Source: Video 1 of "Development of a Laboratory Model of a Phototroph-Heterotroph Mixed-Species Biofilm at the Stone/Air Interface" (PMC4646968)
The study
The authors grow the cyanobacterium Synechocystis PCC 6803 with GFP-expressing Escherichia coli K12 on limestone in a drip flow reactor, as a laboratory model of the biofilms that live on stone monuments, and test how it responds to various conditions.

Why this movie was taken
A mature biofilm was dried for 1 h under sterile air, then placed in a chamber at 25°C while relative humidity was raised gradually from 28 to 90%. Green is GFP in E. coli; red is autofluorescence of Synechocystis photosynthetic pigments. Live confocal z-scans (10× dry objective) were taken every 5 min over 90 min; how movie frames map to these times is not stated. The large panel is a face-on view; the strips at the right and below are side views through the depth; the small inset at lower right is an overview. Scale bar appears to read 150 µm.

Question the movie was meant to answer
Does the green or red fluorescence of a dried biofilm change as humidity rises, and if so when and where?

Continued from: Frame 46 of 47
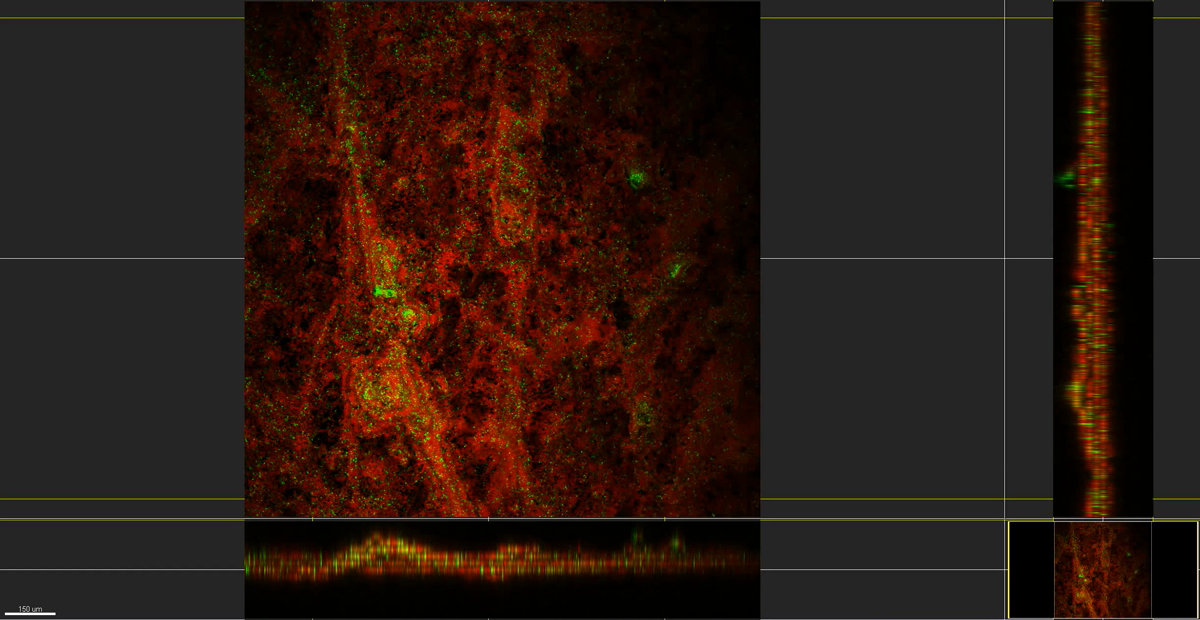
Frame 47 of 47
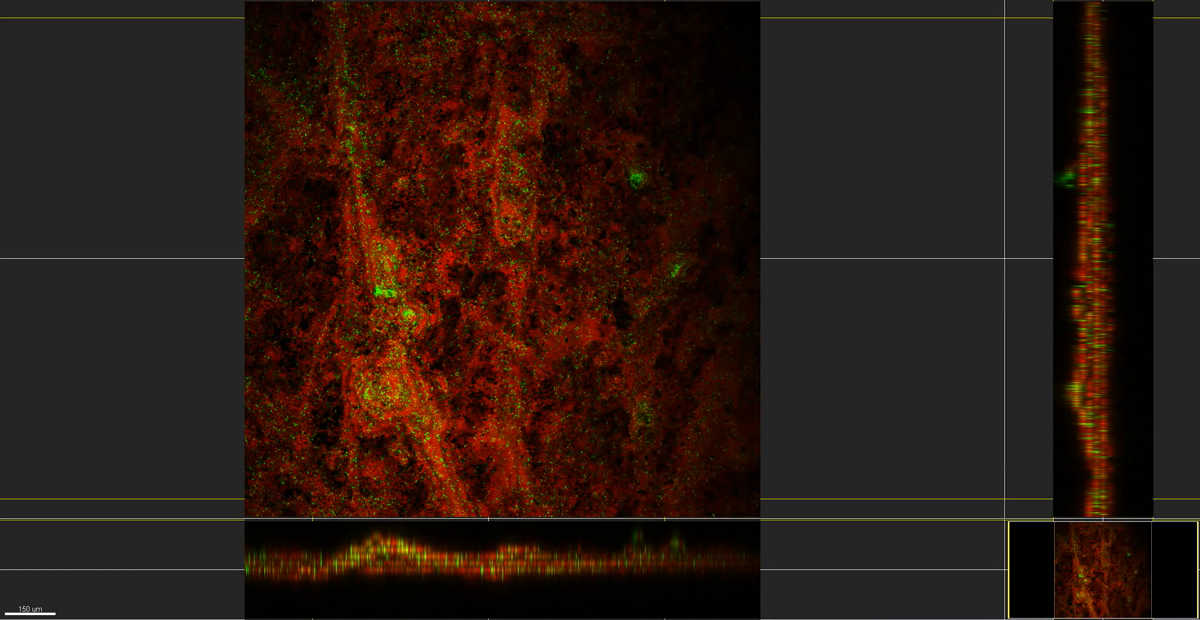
Neither Synechocystis nor E. coli changes visibly over this last step. Pigment fluorescence and GFP hold on both ridges and the far flank, any difference in the outer mat is within frame-to-frame flicker, and the isolated E. coli microcolonies keep their brightness, shape and height. One short step cannot confirm a plateau, least of all in the outer mat, which had brightened sharply just one frame earlier. The outer margin is still at about three-quarters of its starting signal, and under half at its farthest corner, so recovery there is incomplete rather than the biofilm being thinner.

Over the whole movie, both partners lost signal and regained it in place, so fluorophores outlasted drying and humidification without obvious detachment. Across most of the field Synechocystis pigment signal ends about a tenth above its start while GFP ends slightly below, the one difference between the species. The shared gradient still points to a common optical cause, but the movie cannot separate this from some rehydration. A stable fluorescent reference on the stone would test the light path, and measuring photosynthesis or respiration would show whether metabolism resumed.

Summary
Synechocystis fixes carbon and probably feeds E. coli in a shared matrix on limestone. Drying slows both, and humid air should let them take up some water. Frame-to-time mapping is unknown, so I give frame numbers.

At frame 1 both partners fluoresced across a ridged mat, so pigments and GFP had survived drying at least in part. By frame 3 both signals were falling, first around two isolated raised E. coli microcolonies. The minimum came at frame 6, with only the main ridge and its far flank dimly visible, and little changed until about 12. From 13 both signals returned in reverse order: main ridge mostly by 28, second ridge mostly by 37, microcolonies and outer mat between 37 and 46, in steps with brief relapses. At 47 the outer margin was still dim.

Structures kept their layout, without detachment. The whole mat moved toward the air between frames 10 and 14, by about two-thirds of its thickness, and stayed there. Survival of fluorescence does not show that metabolism resumed.

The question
Partly answered. Both signals change: they fall together (frames 1–6), stay low (6–12), then recover (13–46). Loss starts at the side with the isolated microcolonies and sweeps across the ridges; recovery runs back the same way. The humidity at each step cannot be read from the movie.

The cause is not settled, but most of the change looks optical. Pigment and GFP lose the same fraction at the same place, and at frame 40 both relapse together along the same gradient, then rebound one frame later. In the paper's biocide movie, by contrast, each signal falls by a similar fraction everywhere, GFP more than pigment, without a sweep or recovery. Cyanobacteria are also generally reported to need liquid water to restart photosynthesis (PMC11102867, PMC13401097). On the other side, a later model cites Villa et al. 2015, probably this study, for viable cyanobacterial biofilms down to about 70% humidity (PMC11358337). A constant-humidity control is needed.

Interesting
1. Synechocystis pigment fluorescence ends about a tenth above its start across most of the field, on ridges and flat mat alike, while GFP ends about 5% lower. Rehydration may have relieved quenching or altered phycobilisome coupling, and GFP may have bleached slightly. Fairly confident in the difference, low in the cause. Test with raw intensities, emission spectra and pulse-amplitude-modulated fluorometry.

2. E. coli forms compact, raised microcolonies that persist through the cycle. One returns rounder and ring-edged: its bright core covers nearly twice the area with about the same total GFP, while the mat's lateral spacing is unchanged. Its matrix may have loosened on hydration, or the view may have changed. Moderate confidence in the shape change, low in the cause. Test with a matrix stain and finer z-stacks, and with two differently labelled strains to ask whether microcolonies are clonal.

3. The mat's base and crest move toward the air together, equally on thin mat and thick ridge, with a small sideways step and no later movement. Stage, stone or focus movement explains this best; swelling of unlabelled matrix beneath is unlikely. Test with beads fixed to the stone and reflection imaging of its surface.

